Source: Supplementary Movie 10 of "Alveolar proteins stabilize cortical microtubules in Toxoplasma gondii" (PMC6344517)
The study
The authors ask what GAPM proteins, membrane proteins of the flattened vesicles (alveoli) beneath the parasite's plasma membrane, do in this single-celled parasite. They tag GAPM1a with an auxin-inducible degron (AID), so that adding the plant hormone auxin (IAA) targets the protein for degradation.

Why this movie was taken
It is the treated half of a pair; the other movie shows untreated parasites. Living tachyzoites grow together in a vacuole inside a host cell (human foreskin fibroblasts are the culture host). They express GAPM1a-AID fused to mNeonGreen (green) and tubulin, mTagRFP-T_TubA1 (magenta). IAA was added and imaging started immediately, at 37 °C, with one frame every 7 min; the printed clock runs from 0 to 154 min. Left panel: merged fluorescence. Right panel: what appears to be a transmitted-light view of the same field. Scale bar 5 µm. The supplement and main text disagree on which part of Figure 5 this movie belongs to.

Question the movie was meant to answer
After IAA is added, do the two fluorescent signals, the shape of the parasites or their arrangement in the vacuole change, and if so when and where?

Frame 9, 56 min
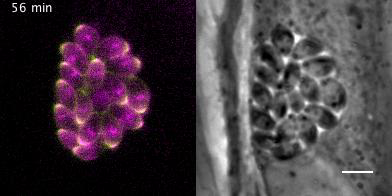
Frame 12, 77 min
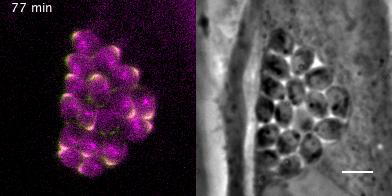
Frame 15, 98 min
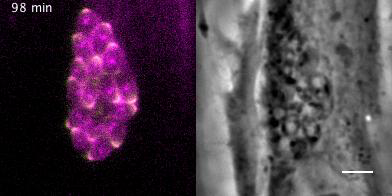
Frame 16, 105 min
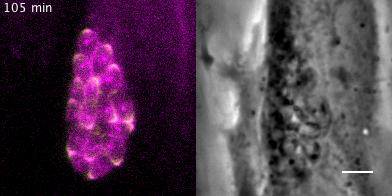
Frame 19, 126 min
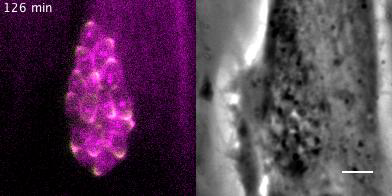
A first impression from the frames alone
A GAPM1a and tubulin cap resists depletion and stays stable for more than an hour after the flanks are lost. Seen: GAPM1a is nearly gone from the flanks by about 70 min. Both proteins stay in one arc per cell to 154 min, and after 98 min the arcs do not clearly shorten. Internal tubulin spots carry little GAPM1a signal, so spill-over is unlikely. Established: the microtubules are rooted in the apical polar ring. Inference: there may be two GAPM1a pools, a flank pool open to degradation and an apical pool protected by dense packing, by immobility or by a different alveolar compartment such as the apical cap alveolus. The boundary may mark an alveolar plate border. It is unresolved whether residual GAPM1a shelters the microtubule stubs or both are simply anchored at the apex.

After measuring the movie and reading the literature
Protein lingers at parasite tip after targeted destruction
When Toxoplasma parasites are made to destroy the membrane-sac protein GAPM1a, it leaves the cell sides within about an hour but fades much more slowly in a small cap at the front end, as the source paper already reports and shows.

Toxoplasma keeps its shape with flattened sacs, the alveoli, laid over microtubules rooted at the front tip. When the parasite is made to destroy the alveolar protein GAPM1a, the first reader saw it vanish from the flanks but persist in an apical cap, with tubulin, for over an hour.

What could not be tested comes first: there is no apical-cap marker and no test that separates proteasome access, tag masking and cytoskeletal binding. Mechanism and border stay open.

The observation holds. In the main movie body green falls from 165 to 22 units by 70 min, while the brightest 1% falls only to 137. Seventeen peaks are found at 70 min and 16 at 154 min; their median falls from 147 to 115 by 98 min, then stays at 105-121. The nine tracked ones agree and do not shorten. In Movie 8, four of four rosette cells keep a tip: body green drops from 58 to 4 between 28 and 70 min, the tips only from 130-158 to 97-111. Spill-over fails, since equally bright tubulin spots carry little green. Two of two untreated movies do not polarise.

Several results count against the reader's wording. The caps are not stable indefinitely: Movie 8 tips fade to 42-81 by 308 min, and none remain at 18 h. A lone cell in Movie 8 keeps more body signal. The tubulin cap is not specific, being bright in untreated and time-zero parasites, and super-resolution at 2 h shows microtubules still running down the body, so sheltered stubs are not supported in this window.

I favour slower local degradation at the apex (about 85%, inferred). Immobility alone is not apex-specific: GAP40 is fixed across the mature complex. Residual GAPM1a lies along microtubules, yet microtubule loss in another strain does not move GAPM1a. A sharp alveolar border is unproven, and graded arcs speak against it.

The paper reports this. It says signal persists at apical and basal ends, perhaps through inaccessibility to the proteasome or a masked tag. Figures 2f, 4a and 5 show it, and GAPM2a behaves alike. Only the cap time course is unplotted.

Verdict: a sound observation, already published with an equivalent interpretation. What is left is a modest time course from two compressed movies: fast flank loss, about an hour of near-plateau at the tip, then slow fading.

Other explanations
1) Separate protected pool in the apical-cap alveolus with a plate border: about 10-15%, untested. Blur and curvature prevent a size test; arcs graded into the flanks and microtubule-aligned tails count against a sharp border.
2) Immobility as the apical-specific cause: weak, about 10%. GAP40, another IMC protein, is essentially fixed across mature IMC. Immobility explains why the difference does not mix away, not why the apex is spared. GAPM1a mobility itself was not measured.
3) Residual GAPM1a sheltering short microtubule stubs: not supported to 2 h, under 10%. SR-SIM at 2 h shows microtubules running down the body after flank GAPM1a is gone (Fig. 4a, e), and about 75% of parasites (n=128) score normal arrays (Fig. 4c). At 4 h abnormal or absent arrays are common, so later sheltering is untested.
4) Spill-over: under 5%.
5) Bleaching or focus: cannot create the polarity (untreated movies stay even) but may affect late dimming and arc size.
6) More GAPM1a at the apex from the start with equal fractional loss: about 5%. Early frames clip in the main movie; green is about even around cells at time 0 in Movies 7 and 8, and unequal fractional loss is measured in Movie 8.

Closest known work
PMC6344517 (source, opened): same observation and same class of explanation, for GAPM1a and GAPM2a; only the time course of cap intensity is not plotted. That is all that is left as new, and it is minor. PMC4134349 (opened, passages): GAP40 is essentially immobile in mature IMC; no degron, no apical retention. Search abstracts only, not opened: PMC2936552 (ISP1 marks the apical cap), PMC7228768 (AC9/AC10 between apical microtubules), PMC4742064 (GAP40/GAP50/GAPM in IMC biogenesis); none of these abstracts mentions GAPM retention at the apex.

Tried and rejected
Spill-over. Bleaching as cause of polarity. Survivor bias: counting all peaks gives the same time course as the 9 tracked. Stable beyond 154 min: rejected in Movie 8, the tips fade. Microtubule stubs to 2 h: contradicted by Fig. 4. Automatic tracking in Movie 8 failed (0 of 6), replaced by hand-placed tips. Lone-cell box measurement missed the cell at 154 min and is discarded. Cap border against ISP1: cannot be run, no marker.

